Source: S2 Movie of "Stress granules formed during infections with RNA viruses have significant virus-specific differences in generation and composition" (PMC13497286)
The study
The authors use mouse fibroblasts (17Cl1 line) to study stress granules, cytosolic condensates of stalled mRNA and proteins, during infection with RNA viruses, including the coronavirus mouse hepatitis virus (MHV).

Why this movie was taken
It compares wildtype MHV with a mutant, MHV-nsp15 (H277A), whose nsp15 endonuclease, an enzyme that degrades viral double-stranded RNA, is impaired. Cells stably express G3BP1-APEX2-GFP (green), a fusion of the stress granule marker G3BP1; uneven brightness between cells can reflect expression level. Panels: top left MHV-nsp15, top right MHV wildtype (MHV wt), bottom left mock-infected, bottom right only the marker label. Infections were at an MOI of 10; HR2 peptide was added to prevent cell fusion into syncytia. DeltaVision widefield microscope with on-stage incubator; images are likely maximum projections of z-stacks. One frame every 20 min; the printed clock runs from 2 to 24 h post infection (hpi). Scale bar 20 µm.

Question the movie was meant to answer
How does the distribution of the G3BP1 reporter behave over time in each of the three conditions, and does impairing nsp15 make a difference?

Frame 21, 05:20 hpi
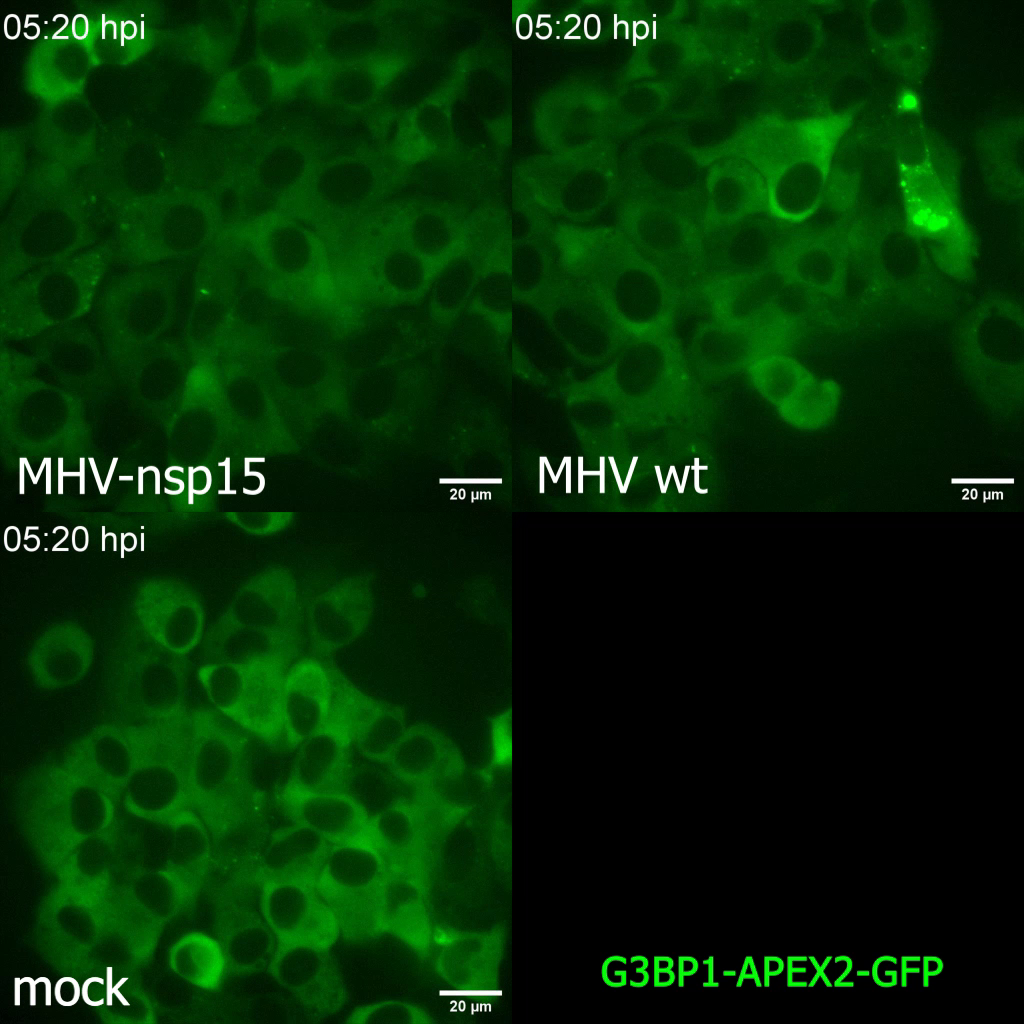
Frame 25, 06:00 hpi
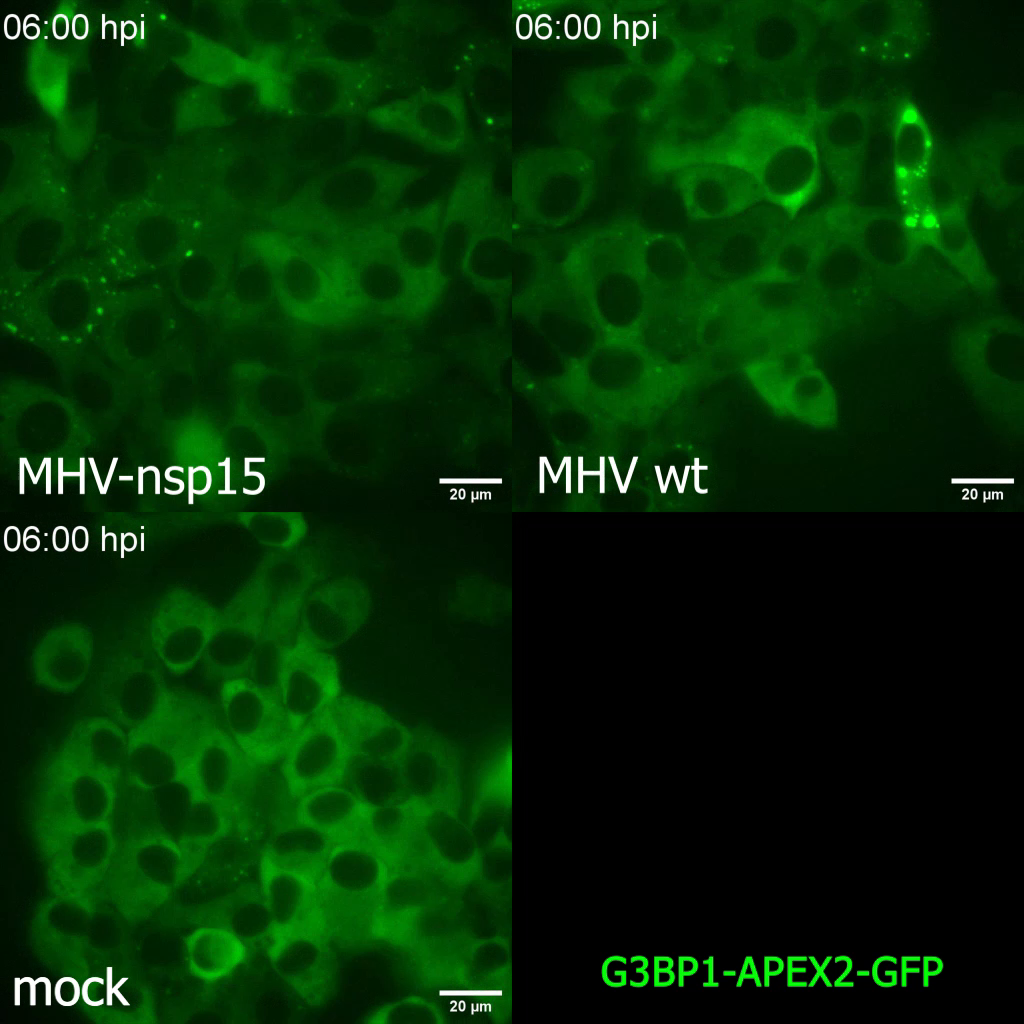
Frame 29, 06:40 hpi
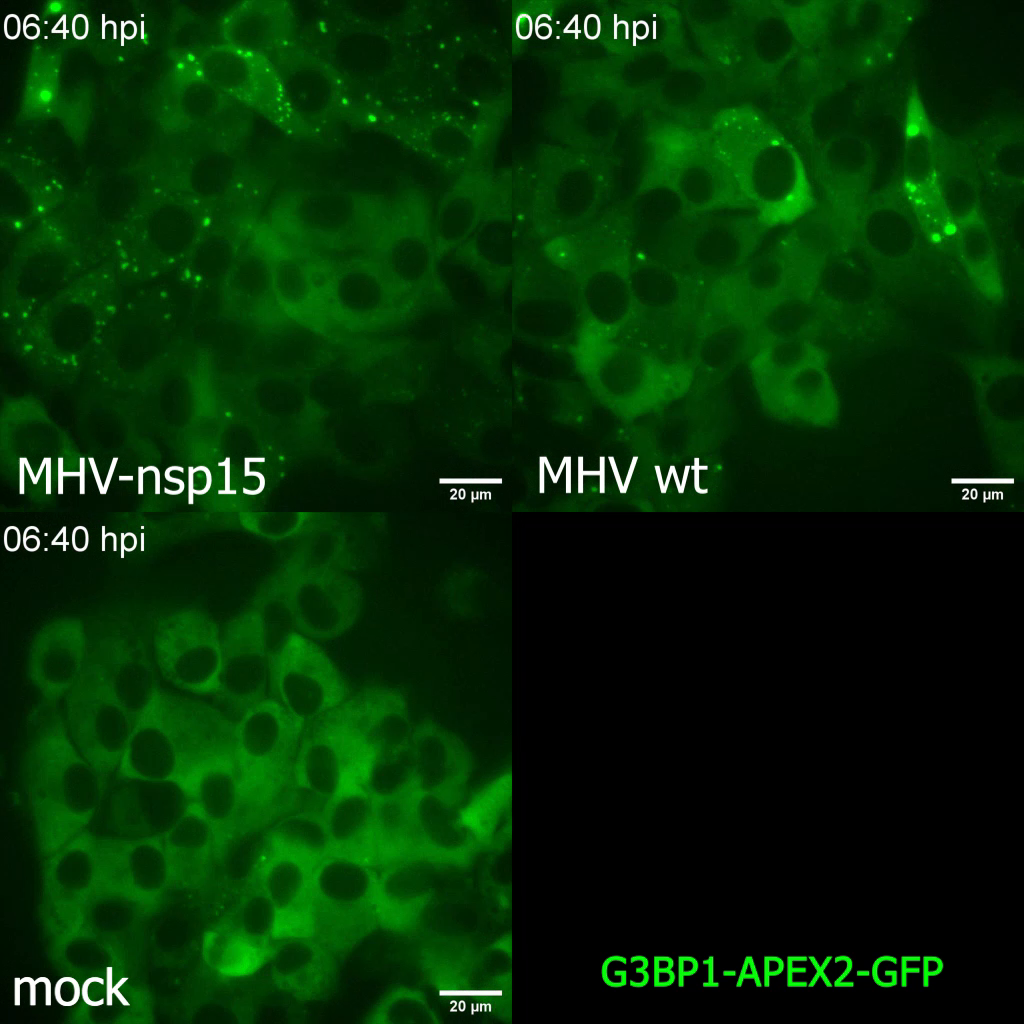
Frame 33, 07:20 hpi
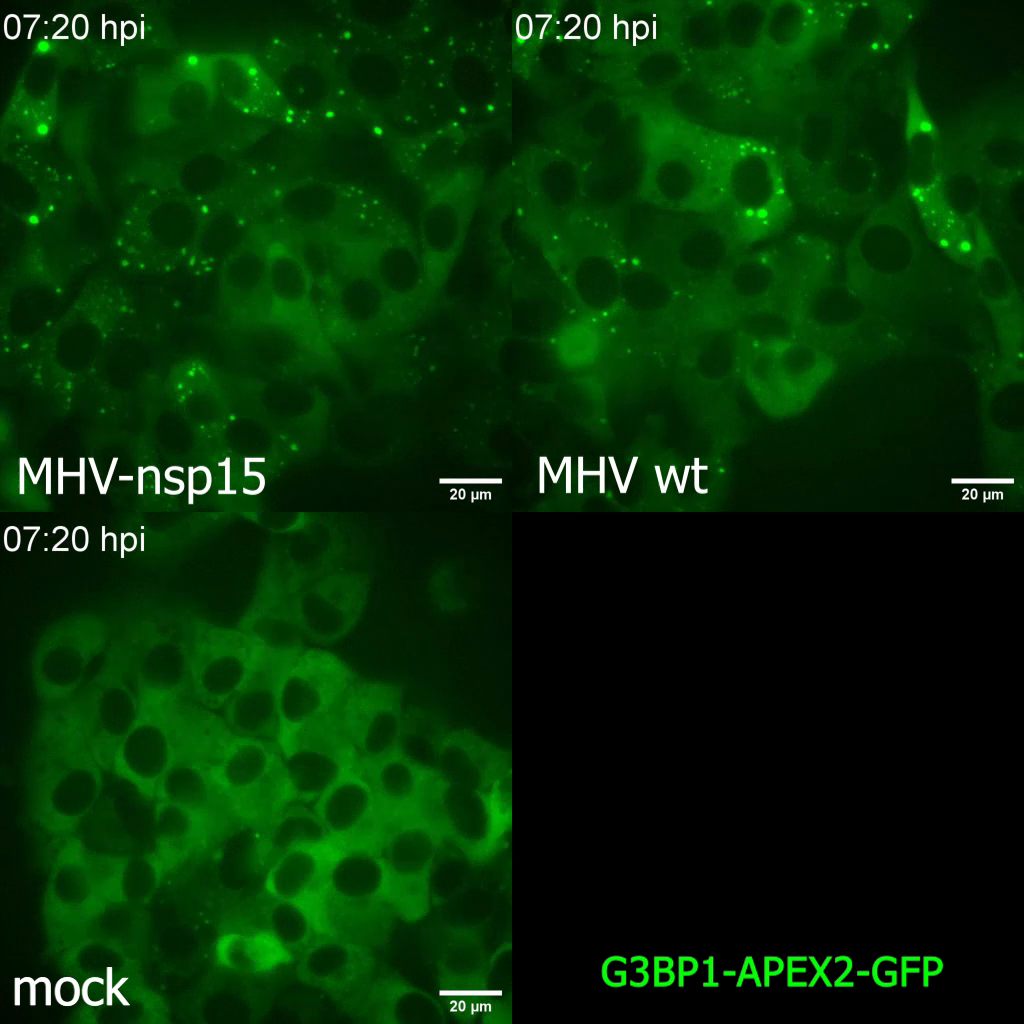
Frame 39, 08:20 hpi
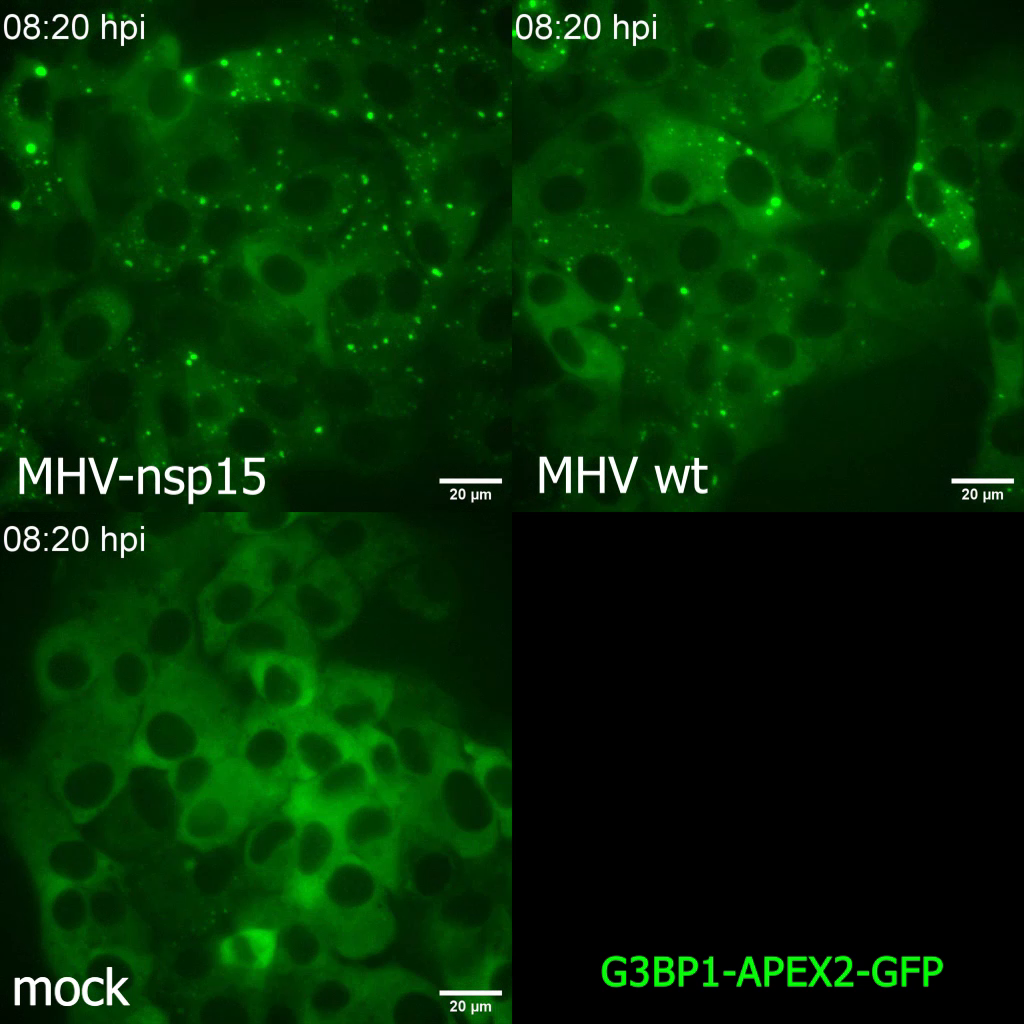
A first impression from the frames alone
Late-responding MHV-nsp15 cells seem to keep granules far longer than early responders. Seen: the two earliest responders (05:20-06:20) are largely smooth by about 09:20-10:40. The region that stayed diffuse until 07:20 and gained rings of foci by 08:00 is where a granular cluster remains at 16:00-21:00, with one cell still granular at 24:00. Inference: if these are the same cells, granule lifetime is not a fixed timer and may even run opposite to onset time. That weakens my earlier suggestion that staggered onset explains much of the persistence. Late cells may have low, lasting viral RNA, or fail to make the viral product or host feedback that ends the response. Caveat: foci at the opposite upper edge appear early and also persist, and cell identity was not tracked for the whole period.

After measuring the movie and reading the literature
Stress granule lifetime varies between neighbouring infected cells
In one field of cells infected with the nsp15-mutant coronavirus, stress granules lasted from about two hours to more than sixteen, and in the 19 cells that could be followed the time a cell began making granules did not measurably predict how long it kept them.

Two limits come first. Nothing in the movie measures viral RNA or stress signalling, and only one nsp15-mutant field is available, so causes are untested and a moderate onset-lifetime relation cannot be ruled out.

The reader saw early responders clear their granules while a late-responding region kept them. The examples are real. The earliest cell forms G3BP1 foci at about 05:20 and is smooth by about 08:40; a second follows, though its automatic end is spoiled by neighbours' foci. The late cluster, viewed every 20 minutes, is smooth until 07:20, granular from 07:40 and still holds about six foci at 24:00. It is the same cell, not an immigrant. It is also unusual: two nuclei appear to share one cytoplasm by about 05:00, before granules form. Much of the "region" is this one cell.

The rule does not hold up. Of cells called by hand, 6 of 10 early starters and 5 of 7 late starters kept granules for eight hours or more. Allowing for cells whose end was not seen, the concordance between later onset and longer life is 0.60 by hand (95% 0.35-0.83, n = 19), 0.49 without the reader's two cells, and 0.43 by automatic calls (n = 17), where 0.5 means no relation. A tracking-free tile analysis gives about zero. The late cell's neighbour started at the same time and looks largely smooth within about two hours, although the automatic count says 12:00 or later. Cells 11, 13 and 29 started at 06:00-06:40 and persisted beyond 16 h by both methods.

Some results lean the other way. The five short-lived cells start slightly earlier (p = 0.08), without blinding, and four lie on one side. Cell 16, persistent by eye, ends near 09:30 automatically. Onset and end time correlate weakly at some settings.

What remains is that hand-called lifetimes in this field range from two to over seventeen hours, so a fixed lifetime with staggered starts is a poor account of the long tail. A plausible cause is uneven dsRNA: S14 Fig shows mutant-infected cells at 8 hpi in two dsRNA populations, 54.9% high, but in different samples and not tied to granules.

The paper reports prolonged persistence as mean counts; Fig 8 could not be opened. The nearest outside paper opened follows granules in 13 single cells with another virus. What is new is a modest per-cell timing detail. Blind tracking of all four series with a dsRNA or eIF2α readout would settle it.

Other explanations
1. Late onset goes with longer lifetime (reader): about 20%. For: cells 1 and 2 against 7+8; short-lived cells start earlier (p = 0.08); hand concordance 0.60. Against: 0.49 without cells 1 and 2, automatic 0.43, early persistent cells 11, 13, 29. Needed: all four image series, blind calls. Not runnable here.
2. The extreme cell persists because it is binucleate or large (about 30% for that one cell only). For: two nuclei before foci appear. Against: cells 16 and 30 also granular at 24 h by eye. n = 1 tracked binucleate cell; no comparison possible.
3. Regional effect, such as local infection timing or relatedness (about 25% as contributor). For: 4 of 5 short-lived cells are on the left. Against: cell 9 on the right. Not separable in one field.
4. Late foci are aged aggregates (about 20% for the final hours). For: fewer, larger foci at 24 h. Against: nothing in the movie tests it; the paper's cycloheximide test is at 8 hpi in wild type.
5. Artefact: under 5% for 7+8 (continuous track; panel median 49-56 throughout), but real for buried cells 2, 3, 4, 23 and edge cells 16, 30.

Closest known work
PMC13497286 (source; opened in passages): same movie, population-level persistence with the mutant. New here: per-cell onset and duration, and the absence of a detectable relation between them.
PMC13274924 (opened in passages): nearest outside paper. G3BP1-RFP live imaging in foot-and-mouth disease virus infection with SG number traced in 13 single cells; same kind of measurement, but another virus, transient foci followed by G3BP1 cleavage and cell death. The passages read show no onset-duration comparison and no 16 h persistence.
PMC11975131 (opened in passages): coronavirus nsp15 suppresses stress granules and PKR-eIF2α shutoff; no per-cell time course in the passages read. Its reference 30 (PMC7946191) is retracted (PMC13061217, title seen in a check, not opened).
PMC10893100 (not opened): OC43 induces GADD34.
PMC5350567 (attempted, not available).
From memory, leads only: stress granule oscillation in hepatitis C virus infection and stochastic single-cell stress-response switching; not returned by searches.

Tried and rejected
Fully automatic nucleus tracking lost many cells after about 12 h; replaced by hand anchors. Low spot threshold gave false onsets near 4.7 h from spontaneous and neighbouring foci. Uncensored Spearman was followed by censoring-aware concordance with permutation and bootstrap. Tile analysis is tracking-free, but onset enters both terms, giving a negative bias, so the negative wild-type values are reported but not interpreted. Cells 5, 14, 19, 20, 21, 24, 26, 28 were excluded from the automatic correlation (labels, edges, burial, or no clear foci); cell 19 is in the hand set. A persistent-early claim resting on cells 16 and 30 was dropped, because automatic calls disagree; cells 11, 13 and 29 carry it. My first wording of "2-4 h or 8 to over 16 h" was withdrawn as too sharp. Fig 8 could not be opened.

